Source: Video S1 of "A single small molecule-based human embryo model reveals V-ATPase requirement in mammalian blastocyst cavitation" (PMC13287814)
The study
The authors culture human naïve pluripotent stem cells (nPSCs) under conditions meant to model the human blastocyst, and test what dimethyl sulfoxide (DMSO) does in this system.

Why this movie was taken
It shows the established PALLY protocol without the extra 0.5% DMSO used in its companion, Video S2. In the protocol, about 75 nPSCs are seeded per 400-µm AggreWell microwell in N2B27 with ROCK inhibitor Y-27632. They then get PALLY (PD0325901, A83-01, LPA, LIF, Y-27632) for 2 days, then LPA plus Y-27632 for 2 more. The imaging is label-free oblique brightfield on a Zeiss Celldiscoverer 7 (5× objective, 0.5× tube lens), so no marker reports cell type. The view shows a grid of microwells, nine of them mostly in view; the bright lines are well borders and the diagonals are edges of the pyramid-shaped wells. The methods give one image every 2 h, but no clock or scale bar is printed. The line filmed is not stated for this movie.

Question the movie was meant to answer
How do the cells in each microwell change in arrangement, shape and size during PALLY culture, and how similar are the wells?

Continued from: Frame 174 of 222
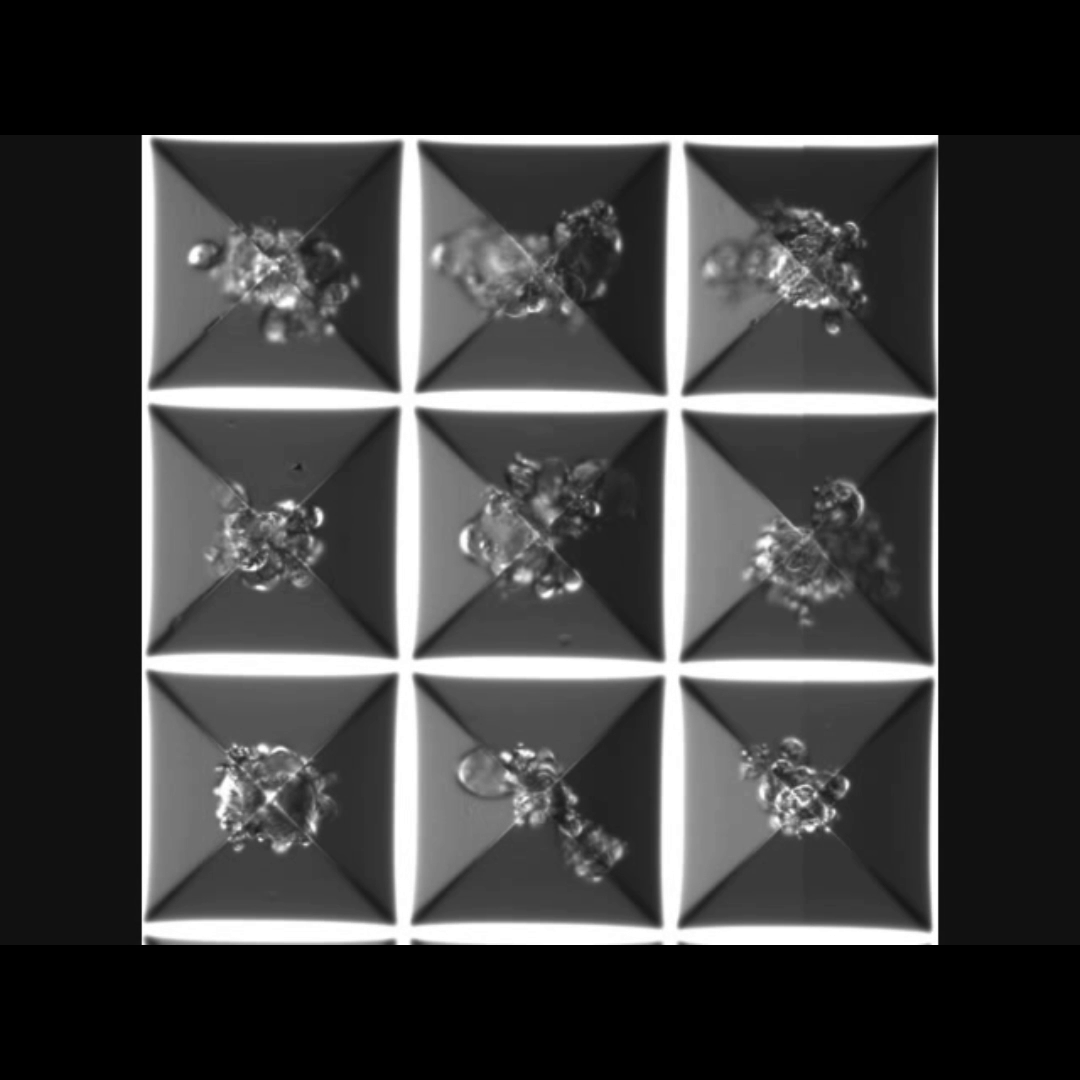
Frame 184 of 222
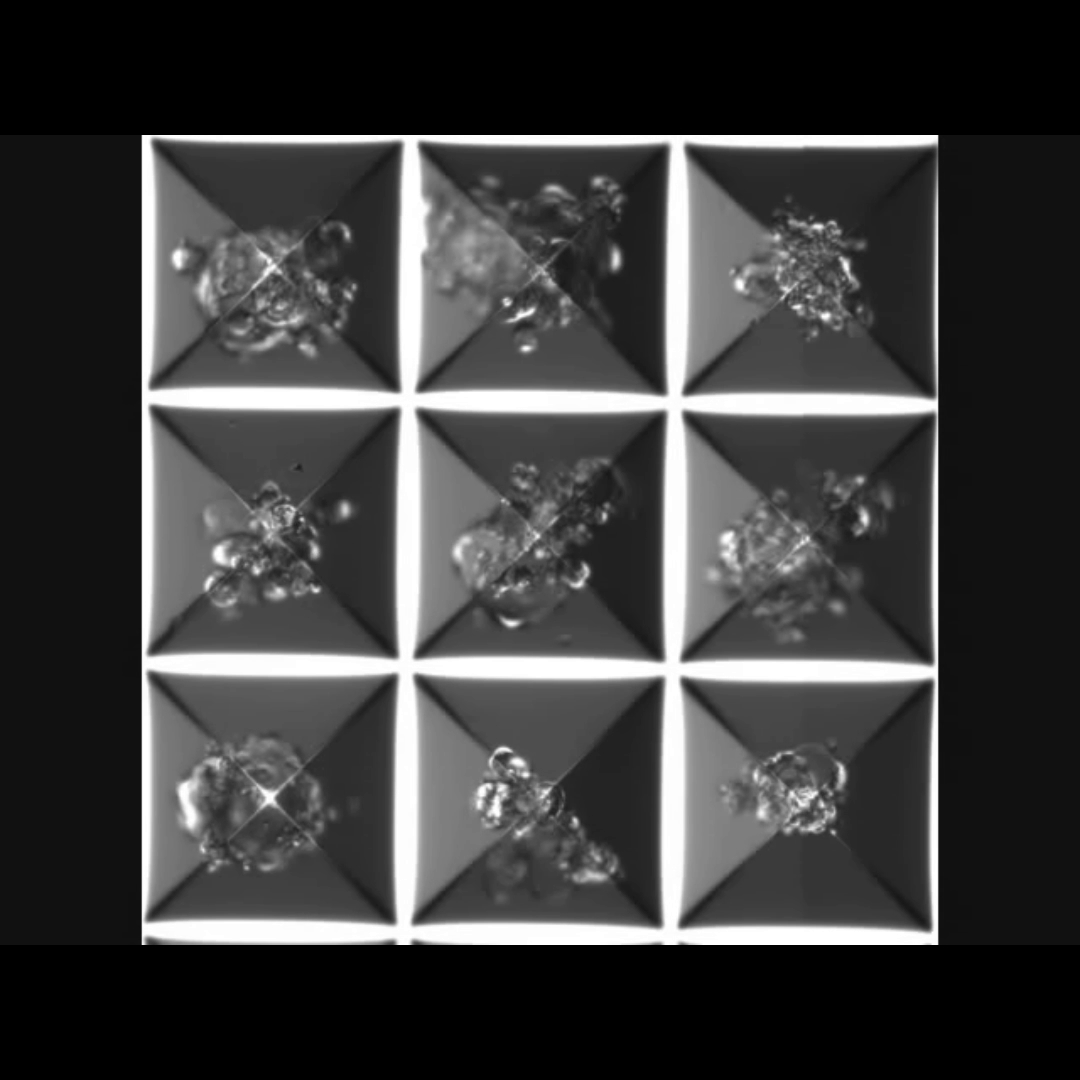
Fluid is probably inflating some aggregates while other compartments empty, all within two imaging steps, roughly 4 h. The lower-left aggregate broadens in both steps, from about 175 µm to somewhere above 200 µm across, and the pit shows ever more clearly through it. Growth that fast with clearing is hard to get from division alone, so ion pumping with water following is the best explanation, although the blurred outline makes the exact gain uncertain. This strengthens the case for one large cavity there. Its margin is too defocused to show whether the wall is smooth and trophectoderm-like. The upper-left aggregate also broadens, and the central and lower-right ones show new smooth, translucent bulges.

The lower-middle sphere disappears in the first step and has not returned at its former size; a small, clear lobe later appears on its core. Junctions probably opened and let fluid out, but a blurred, out-of-focus group of rounded bodies comes into view beside the core in the second step, so part of the tissue may instead have rotated or come loose. The upper-right aggregate similarly broadens, with curved rims, then shrinks to a granular mass. Pumping may therefore be more widespread than stable sealing, keeping the wells out of step.

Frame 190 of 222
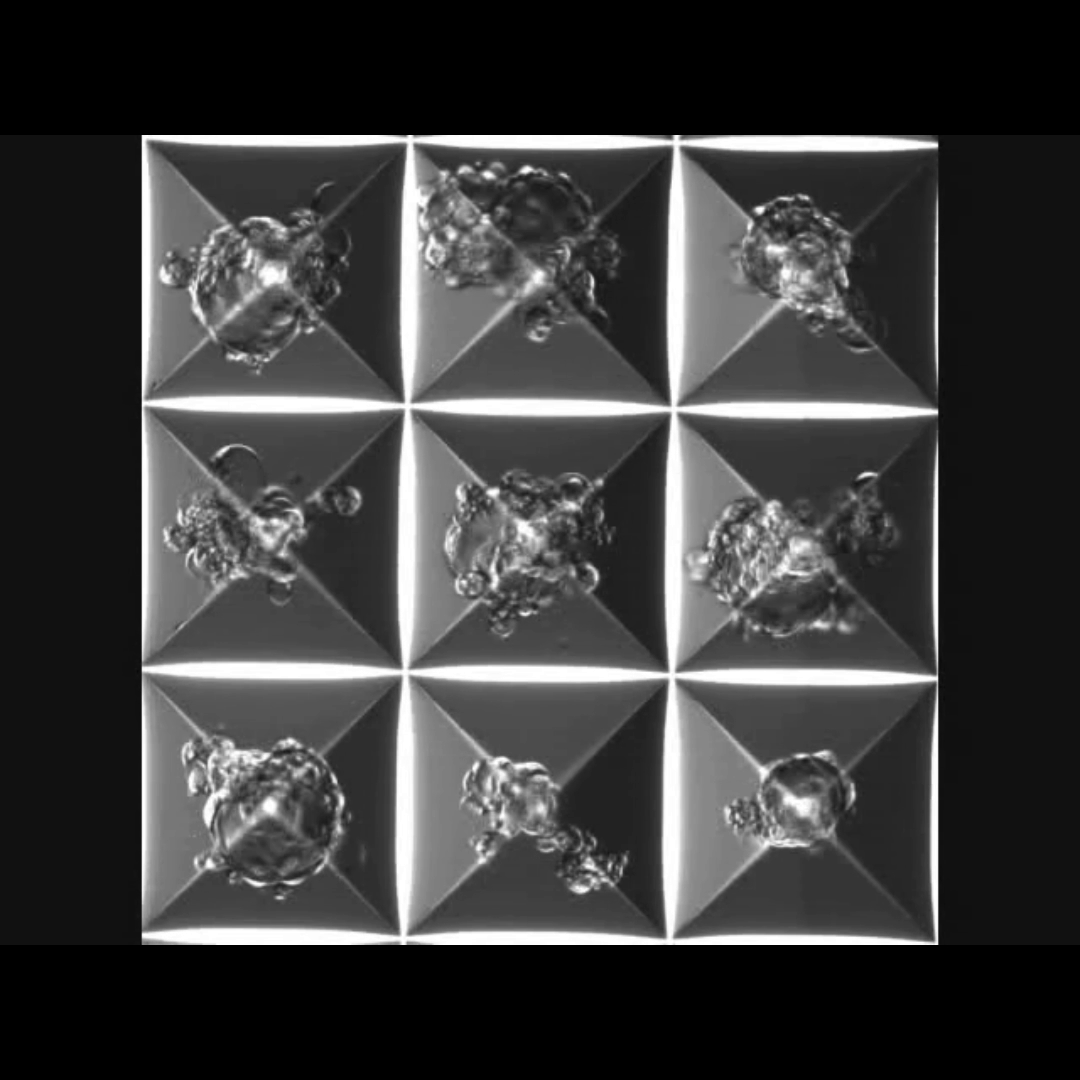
Fluid-filled cavities are now probably present in most wells, some enclosed by continuous cell layers. Early on the grid shifts a little and the aggregates come into much sharper focus, as after another plate handling, so part of this is revealed rather than new. The lower-left aggregate holds a clear compartment about 200 µm across with a thin, beaded wall, as a single-layered epithelium stretched by fluid would look.

After holding still, the aggregates change again in one step. The upper-left one then shows a broad, smooth-walled compartment, and the upper-middle one a large chamber beside a dense mass; inflation or rotation could explain both. The lower-right aggregate, small but now hollow-looking, keeps its round form, as a sealed, pumping epithelium would.

The wells still differ in layout. The middle-left one keeps a nearly clear side vesicle, roughly 75 µm across, while the lower-middle one stays clumpy with an arm upslope. Dense masses beside cavities, as in the lower-left well, seem to lie partly outside them, so they cannot be called inner cell masses without markers.

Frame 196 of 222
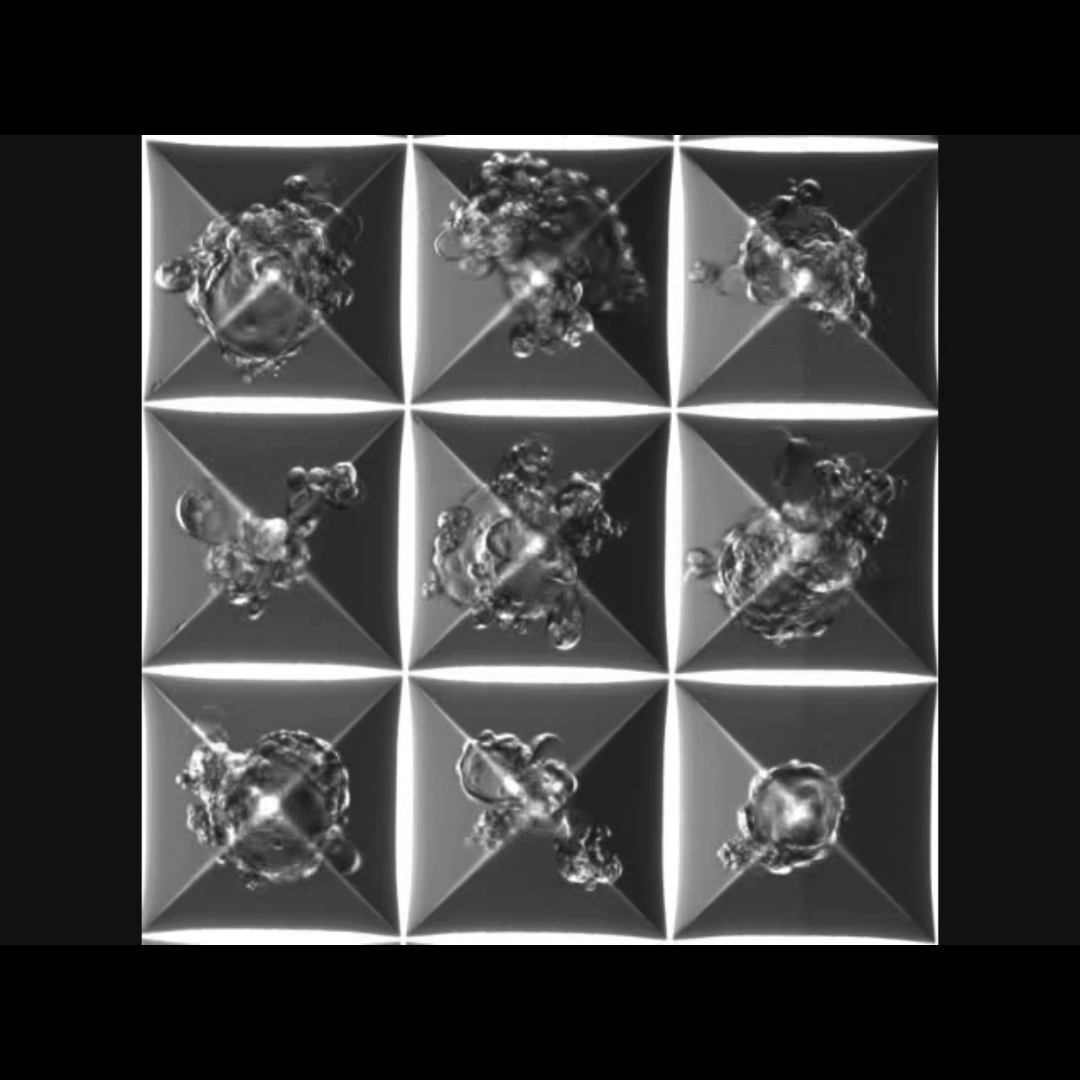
Fluid-filled compartments are mostly being kept while the tissue around them turns and regroups, all in what is probably one 2 h step with the culture otherwise still. The lower-left and upper-left aggregates hold their large, clear compartments, and the lower-right one stays a closed ring about 140 µm across with a thin wall and a granular clump outside. Keeping shape through rearrangement fits tight junctions holding pumped fluid under pressure. The middle-left vesicle also keeps its size as it swings to a new side of its core.

The lower-middle core now shows a thin-walled, clear lobe roughly 90 µm across, so it can probably inflate again after losing its earlier sphere, though rotation could have exposed it. In the upper-middle well, the chamber's outline gives way to a beaded arc, suggesting collapse or turning out of view. The central aggregate shows several curved walls within and lobes outside, more like multiple compartments than one enclosing trophectoderm-like layer.

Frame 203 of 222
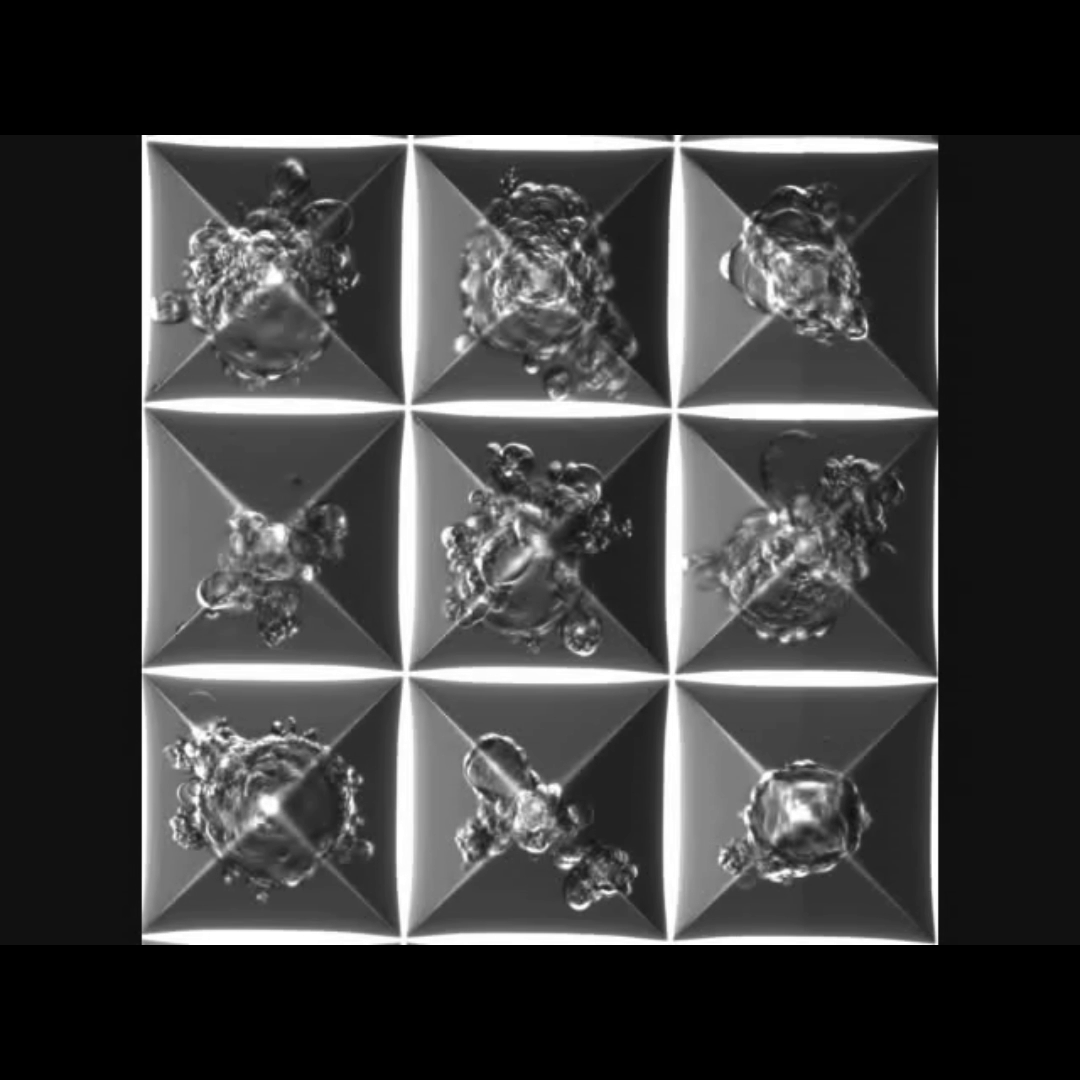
Cavities are probably still expanding in some aggregates and being lost or redistributed in others, all within one imaging step (about 2 h) before the culture holds still. The lower-right aggregate keeps its closed wall as it broadens from roughly 145 to 175 µm, which fits ions and water being pumped in faster than they leak out, although flattening or turning could exaggerate the gain. The lower-left one keeps its large compartment while the dense mass beside it spreads into small clumps around the rim. That material was therefore loosely attached, and even less like an inner cell mass.

The upper-middle aggregate regroups over the pit with a clear compartment at its edge, so its chamber may have turned away earlier instead of collapsing. The central one now shows a broader clear compartment, still crossed by a curved wall. On the upslope side of the middle-right aggregate, a very thin curved wall outlines an almost clear space roughly 100 µm across, probably a fluid-filled vesicle with stretched cells. The middle-left aggregate draws in its arm and no longer shows its large side vesicle, only a smaller lobe, so leakage or rotation is possible. The lower-middle vesicle persists as a longer sac. Swelling is becoming common, but a single enclosing layer is not.

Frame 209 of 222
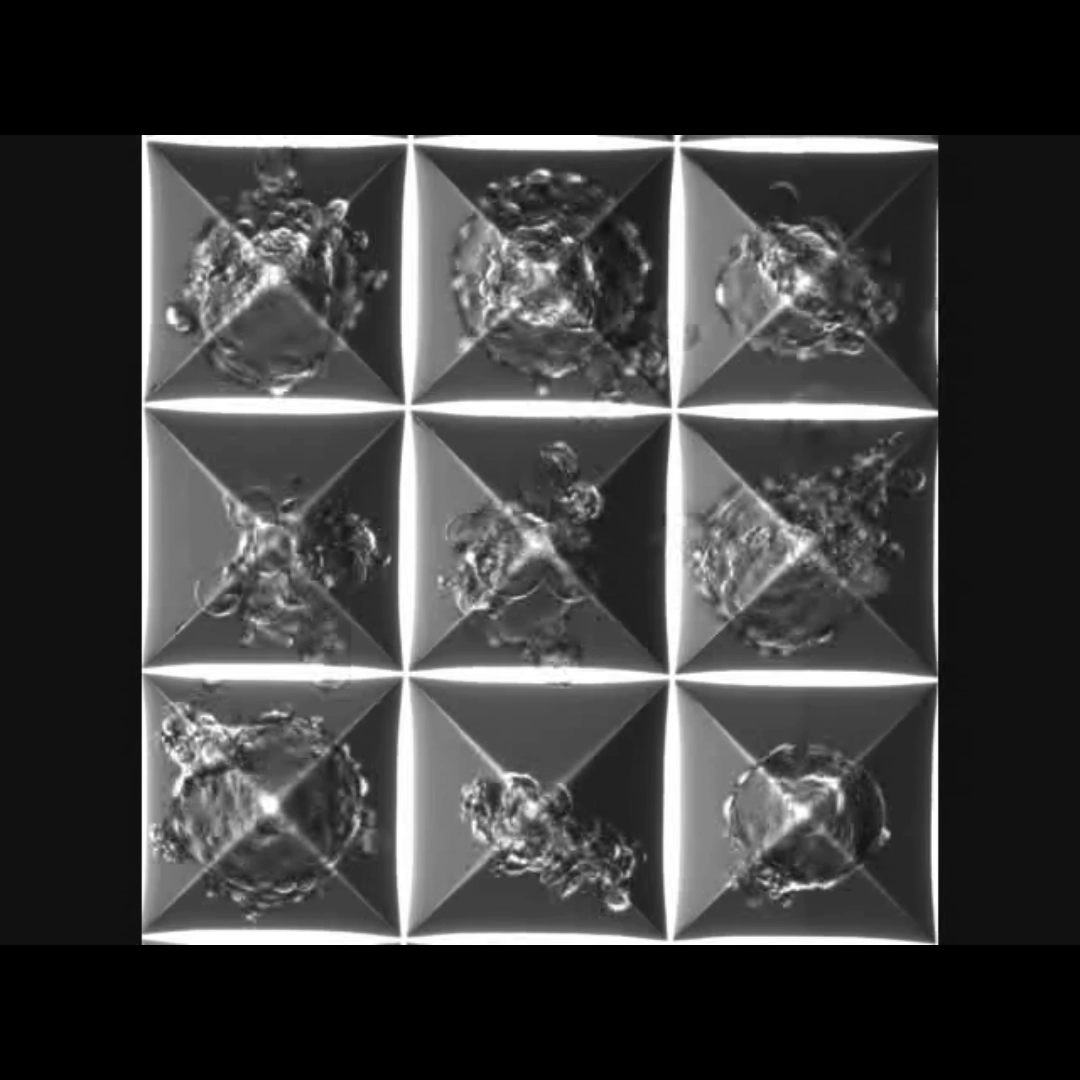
Pumped fluid is probably inflating the best-sealed aggregates, while others lose their compartments, in two steps about 2 h apart with the culture still in between. The lower-right aggregate expands in both steps, from about 170 to 235 µm across, as its thin wall stays rounded and the pit shows more clearly through it. Division alone could hardly account for this, so Na⁺/K⁺-ATPase-driven water entry behind tight junctions is the likeliest cause, though softer focus and flattening could exaggerate the gain.

The lower-left and upper-middle aggregates also broaden, and a beaded outer wall now surrounds much of each. My earlier statement that a single enclosing layer was not becoming common therefore needs softening. The upper-middle dense mass overlies the pit within that outline, but this projection cannot show whether it lies inside the cavity.

The lower-middle sac vanishes in the first step, leaving granular clumps. The central aggregate loses its broad compartment in the second, retaining scalloped walls and lobes upslope. Leakage through unstable junctions or rotation could explain both losses.

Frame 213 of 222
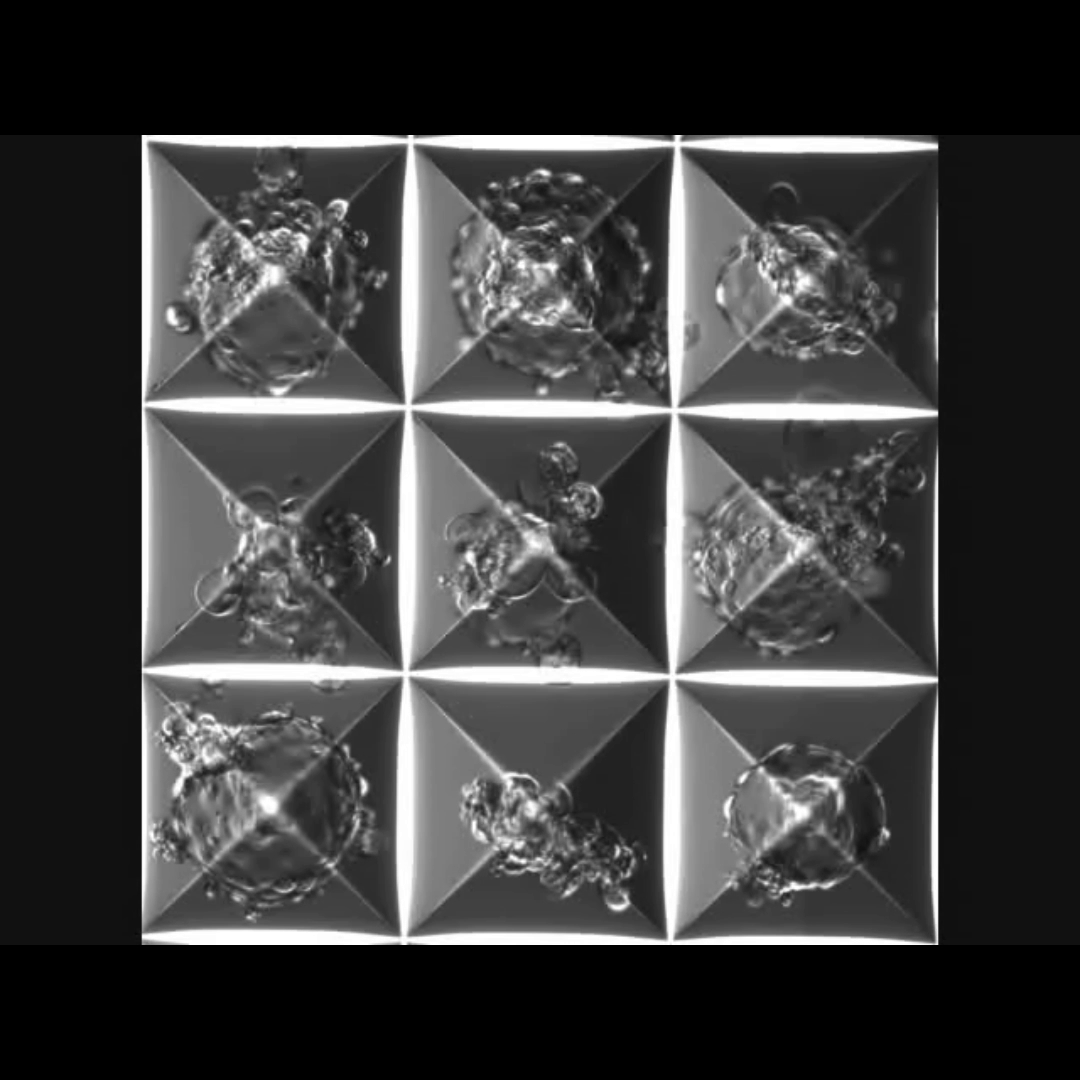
The aggregates show no new swelling or collapse, but this stretch lies within one 2 h imaging interval, so the stillness says nothing about whether their epithelia leak or pump. The lower-right cavity measures about 235 µm across, and the lower-left and upper-middle ones keep the same outlines.

What changes is only how clearly the thinnest walls show at the end, as image detail improves. The middle-left aggregate displays a nearly complete, clear ring roughly 65 µm across, in the same place as the arcs and smaller lobe seen earlier, so this vesicle was probably sealed for longer than I could tell. Above the middle-right aggregate, faint arcs on either side of the well border outline a sphere of about 110 µm. A thin-walled vesicle of similar size stood at that upslope edge before, so it has probably persisted and shifted outward, still attached or floating free. Vesicles like these, with very flat stretched walls, can drop out of view without emptying. Some losses I attributed to leakage, including the middle-left side vesicle, may therefore have been vesicles too faint to see.

